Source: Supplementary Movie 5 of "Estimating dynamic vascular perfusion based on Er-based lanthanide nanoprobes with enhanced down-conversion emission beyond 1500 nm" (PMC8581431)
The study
The authors make an erbium-based nanoprobe (Er-DCNPs) that emits near 1530 nm under 808 nm light, inject it into the blood of living mice, and test whether it can be used to image vessels and blood flow in models of peripheral artery disease.

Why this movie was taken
It belongs to the hindlimb ischemia experiments. The femoral artery and vein of a mouse were closed by ligation, the probe was injected intravenously, and the ligation was released. Grey level is probe fluorescence (1500-1700 nm window), so brighter means more probe-carrying blood. In the matching figure the affected vessel (labelled femoral vein) is the upper one and the normal vessel the lower one. Single view, InGaAs camera, 300 ms exposure stated for these experiments; frame interval, scale and exact moment of release are not given in the frames. Mouse strain is not stated for this movie.

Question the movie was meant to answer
Does the probe signal in the affected and normal vessels change over time around release of the ligation, and if so where and when?

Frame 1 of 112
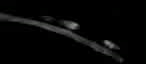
This is the blood supply of a living mouse thigh, seen through a probe carried in the blood. The femoral artery normally feeds the leg's muscle and skin capillaries, and the femoral vein returns that blood toward the heart, helped by thin walls, valves and muscle squeezing. Ligation closes both vessels, so the limb depends on collateral branches. Release tests whether blood refills the closed lumen and how quickly. Signal reports how much probe-carrying blood lies in the light path, not its speed.

The normal vessel is patent: probe fills it as an unbroken, fairly even column along nearly its whole visible length. The affected vessel, labelled femoral vein in the matching figure, holds blood only in two short segments and a faint stretch beside one of them, with a long dark gap between. The gap is probably a lumen emptied or collapsed by ligation, though covering tissue or suture could also hide it. Both segments outshine the normal vessel, which suggests pooled blood, or a more superficial position. Since the probe was injected after closure, it presumably arrived through collaterals or an incomplete seal, unless release has already begun. One frame cannot show whether this blood is moving.

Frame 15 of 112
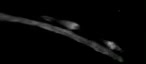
The affected vessel still holds no visible blood in its gap: its two segments stay separate, and no probe front advances from either side. The block therefore appears to persist, with no sign that the blood beyond it drains or spreads. If the ligature has already been loosened, the lumen has not yet reopened; a vein squeezed flat has little pressure to push it open, so this is possible but not shown.

The two segments do not behave alike. The bright core of the segment beyond the gap creeps steadily away from the gap, by roughly a tenth of that segment's length, while the facing segment and the normal vessel stay put. The movement is therefore local: the vessel there is probably being pulled or relaxing, or blood is shifting inside the segment. The change in edge sharpness in the first frames is compression settling, but the creep continues after it clears.

The normal vessel stays filled at about the same level, which suggests that the probe is already circulating rather than arriving as a first bolus. That makes it a useful reference here: later brightening confined to the affected vessel would point to local refilling.

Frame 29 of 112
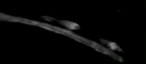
The affected vessel is probably beginning to let blood back into its closed lumen, from one side only. The segment beyond the gap sends a faint tongue of probe toward the other segment; it appears about halfway through the interval and persists, while the normal vessel and the segment across the gap hold nearly steady. The change is therefore local, not more probe in the circulation. The tongue is much dimmer than its source, as expected if a thin layer of blood is prying apart a flattened vein.

The segment's bright core dims by about a tenth just as the tongue becomes clear, so pooled blood may be spreading into the newly opened length. The core also continues its creep away from the gap. Because core and tongue move in opposite directions, simple sliding of the tissue does not explain both, but a loosening suture or stretching wall that uncovers blood already there could. Most of the gap remains empty, so through-flow is not restored.

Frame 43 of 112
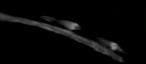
The affected vessel keeps reopening slowly from the segment beyond the gap, and the reopened part fills out more than it lengthens. The faint tongue of probe advances by only about a sixth of the gap that was left, but it grows to about twice its width and its total signal rises by about three quarters. It still stays dim. This fits a flattened vein whose walls are separating sideways as blood collects between them, while its closed tip gives way only slowly; a suture still partly gripping the vessel there would look the same.

The bright core holds its brightness as the tongue grows, which weakens my idea that it simply empties into the new length; some blood may be arriving from behind it. The core still edges away from the gap, so stretching or uncovering of the vessel remains possible. Across the gap, the facing segment shows only a faint point at its end, varying in strength, too small to call refilling. The normal vessel brightens by less than a tenth, and only in the stretch beside the tongue, so the main response is local and the two segments remain unconnected.

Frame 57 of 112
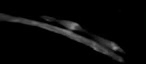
The affected vessel is now reopening from both sides, and its two segments are almost joined by a faint, very thin thread of probe. The tongue keeps filling and broadening through the whole interval, and from early in it the segment facing the gap pushes out a tapering tip. Only the last narrow stretch between them changes late and fast. This corrects my view of one-sided refilling.

The late speed-up suggests that a constriction gave way, probably a loosening suture or flattened walls separating. The lumen is filled least at the meeting point, which is therefore probably where it remains tightest. The bright core beyond the gap shrinks and dims slightly as the thread forms, so some of its blood may be spreading into the new length; the facing core does not dim, and it stays put as its tip grows, which argues against simple sliding there.

The normal vessel also changes. It brightens by about a quarter in the stretch beside the gap and the segment beyond it, while its end farthest from that segment dims by about a quarter, then starts to recover. The probe content or filling of the blood there is therefore changing at the same time as the affected vessel reopens, and the normal vessel is no longer a steady reference. This cannot explain signal appearing in an empty gap. Whether blood passes through the thread remains unknown.

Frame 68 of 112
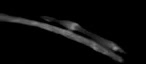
The affected vessel now holds blood along its whole former gap: the thread between the two segments closes within the first couple of frames and becomes a continuous, dim column. The column then keeps filling through the interval, and its narrowest part ends with about three times the signal it had as a thread. That pattern fits a last tight point giving way, followed by blood slowly spreading the walls. A continuous column shows that the two segments are joined, but not that blood is passing through.

The new length remains narrower and dimmer than either segment, especially next to the facing segment, so the vein is probably still only partly distended there; residual suture grip or wall spasm could do the same. Both bright cores persist in place, so the pooled blood has not been flushed out, which gives no sign of brisk flow.

The normal vessel brightens along its whole visible length, with little widening. The rise had started beside the gap and now spreads toward the end farthest from the affected vessel's far segment, where the signal is up by about two fifths in this interval alone. Brighter blood is therefore probably spreading along this vessel in that direction, rather than the illumination rising, because the affected cores do not brighten with it.

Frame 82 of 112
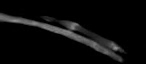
The affected vessel is now opening wider rather than longer. The column in the former gap broadens beside the facing segment, where it had been narrowest, first quickly and then ever more slowly. Its signal also evens out along its length, with the stretch nearest the segment beyond the gap losing some brightness, so blood is probably redistributing as the wall rounds out. The column stays dim and both bright cores remain in place, which still gives no sign of brisk through-flow.

The normal vessel shows flowing blood directly. Late in the interval a patch a few percent to a tenth brighter than its surroundings appears beside the affected vessel's far segment and runs toward the vessel's other end, reaching it by about frame 82, with a second patch following. Each is probably blood richer in probe, or clumped probe, carried by the stream, so this vessel's downstream end is the one farthest from that segment. Whether that end lies toward the trunk or the foot is not shown, so the vessel cannot be named as artery or vein from this.

Its downstream end also brightens by about half, far more than the middle, which completes the rise spreading in the same direction. More probe in the passing blood explains this better than widening, which is slight. No comparable patch can be followed in the affected column, although there it would be close to the limit of detection.

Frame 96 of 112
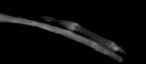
The affected vessel is approaching a plateau: its reopened length widens and brightens by only a few percent early in the interval and then holds, and both bright cores stay in place. The fast phase, when the last closed stretch gave way, is over, and the wall is probably near a balance between low internal pressure and whatever still restrains it, such as residual suture grip, spasm or surrounding tissue. Collapsed veins elsewhere settle with inside and outside pressures nearly equal, as in human jugular veins [PMC5473973]. Blood entering and leaving at equal rates would look just as steady, so the plateau does not prove stasis. Still, the persistent brightness difference between cores and column gives no sign that they are becoming alike in filling or probe content.

The normal vessel keeps flowing. The bright patch near its downstream end leaves the view early in the interval, and a second patch crosses from the middle of the vessel to the same end within a few frames, so these are travelling blood, not fixed features. After they have passed, the vessel stops brightening and loses up to about a tenth along parts of its length. The supply of extra probe-rich blood has therefore probably peaked, though a small change in vessel filling would look alike.

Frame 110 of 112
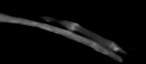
The affected vessel is not quite at rest: its reopened length brightens again by about 15%, and by about a fifth in its narrowest part, which also widens slightly, while the facing bright segment does not spread or wash out. The normal vessel dims by a few percent over the same frames, so more light or more circulating probe does not explain the rise. Blood is probably still being added, and the vein is distending slowly rather than having settled at a fixed partial filling. Slow exchange that brings richer blood into the column would look similar.

The bright core beyond the gap brightens slightly, which fits blood collecting on that side but is too small to settle the direction. The faint stretch outside the facing segment stays dim and joins it only through a thin neck. Blood may therefore still meet a narrowing outside the former gap, although a deeper course of the vessel there would look similar.

Across the movie, the closed length refills slowly, joins quickly, then fills ever more slowly, while the normal vessel gains a stronger probe signal and carries visible moving patches. The affected lumen has regained blood, but nothing shows normal flow through it, because steady exchange and near-stasis would look alike.

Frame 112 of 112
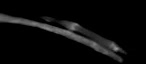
The affected vessel does not visibly change over these last frames: its reopened length stays continuous, dim and steady in width, with the brighter blood still held at both ends. The normal vessel is equally steady. So short an interval adds little, and cannot show whether the slow filling has stopped.

The reopened length is now nearly as wide as the segments it joins yet still much dimmer, so its low signal cannot come from narrowness across the view alone. The vein is probably still flattened in depth, holding a thin sheet of blood, although blood carrying less probe or more overlying tissue would look the same. This refines my earlier idea of simple partial distension. The movie therefore ends with a rejoined lumen, but whether blood is passing through it to drain the limb remains untested.

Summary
The femoral vein drains the leg through a thin wall that collapses when emptied, so after ligation its lumen must be pushed open again by blood. The probe shows where blood lies, and its speed only where an uneven patch can be followed. Times are frame numbers, because no interval is given. At frames 1-15 the affected vessel holds blood in two bright segments and a faint outlying stretch, with a dark gap between the segments; the core beyond the gap already creeps away from it. By frame 29 a dim tongue enters the gap from that side, and it broadens and creeps on through frame 43. The facing segment extends from about frame 46, a thin thread links them at frame 57, and they join within two frames. The column then fills, quickly to about frame 75 and ever more slowly after, with a further gain of about 15% between frames 96 and 110. Slow creep followed by a quick join suggests a constriction giving way, probably suture or flattened wall. The normal vessel brightens by about half to three quarters, mainly between frames 48 and 80, with little widening, and then loses a few percent. Bright patches run along it between about frames 75 and 86. The reopened length stays dim, so it is probably still flattened.

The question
Mostly answered for where and when. In the affected vessel the change is mainly in the gap between its two segments: empty at frame 1, entered from one side by frame 29, bridged by frame 59, wider by frame 82, and still gaining slowly to about frame 110. Its bright cores change little. The normal vessel also changes strongly: the rise starts beside the gap at about frames 48-57 and reaches the end farthest from the affected vessel's far segment by about frame 74. It is therefore not a constant reference, although its rise cannot explain signal appearing in an empty gap. The frames do not mark the release, so the delay from release to refilling cannot be measured, and release as the cause is inferred. Flow is visible in the normal vessel, but restored through-flow in the affected vessel is not shown.

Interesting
First, the affected vessel's bright cores persist after the segments join. Blood may be caught in valve pockets, since mouse femoral veins do have valves, at places where tributaries join [PMC12658363]; or probe may be held in clot or injured wall, or the lumen may simply be thicker or shallower there. I am confident they persist, but not why. Histology for fibrin and valves, or ultrasound of the lumen at each core, would help.

Second, the gap fills from both ends, slowly and then quickly. This could reflect a collapsed vein opening once pressure passes a threshold, or simply suture movement; the steady creep of the far core means that some local movement does occur. My confidence in the mechanism is low to moderate. Ultrasound of the vein's cross-section, with timed release and venous pressure, would separate them.

Third, the normal vessel brightens as the affected vessel reopens, and two brighter patches each cover about two thirds of its visible length in six to eight frames, both in the direction in which the rise mainly spreads. That direction of flow is clear. Because the rise begins beside the gap rather than at the upstream end of the view, probe-rich blood may enter there through a side branch, perhaps draining the reopened limb; a general rise in circulating probe fits less well. My confidence in this source is low. Imaging a distant vessel and sham-released animals, with Doppler flow and a wider view that shows the branches, would test it.

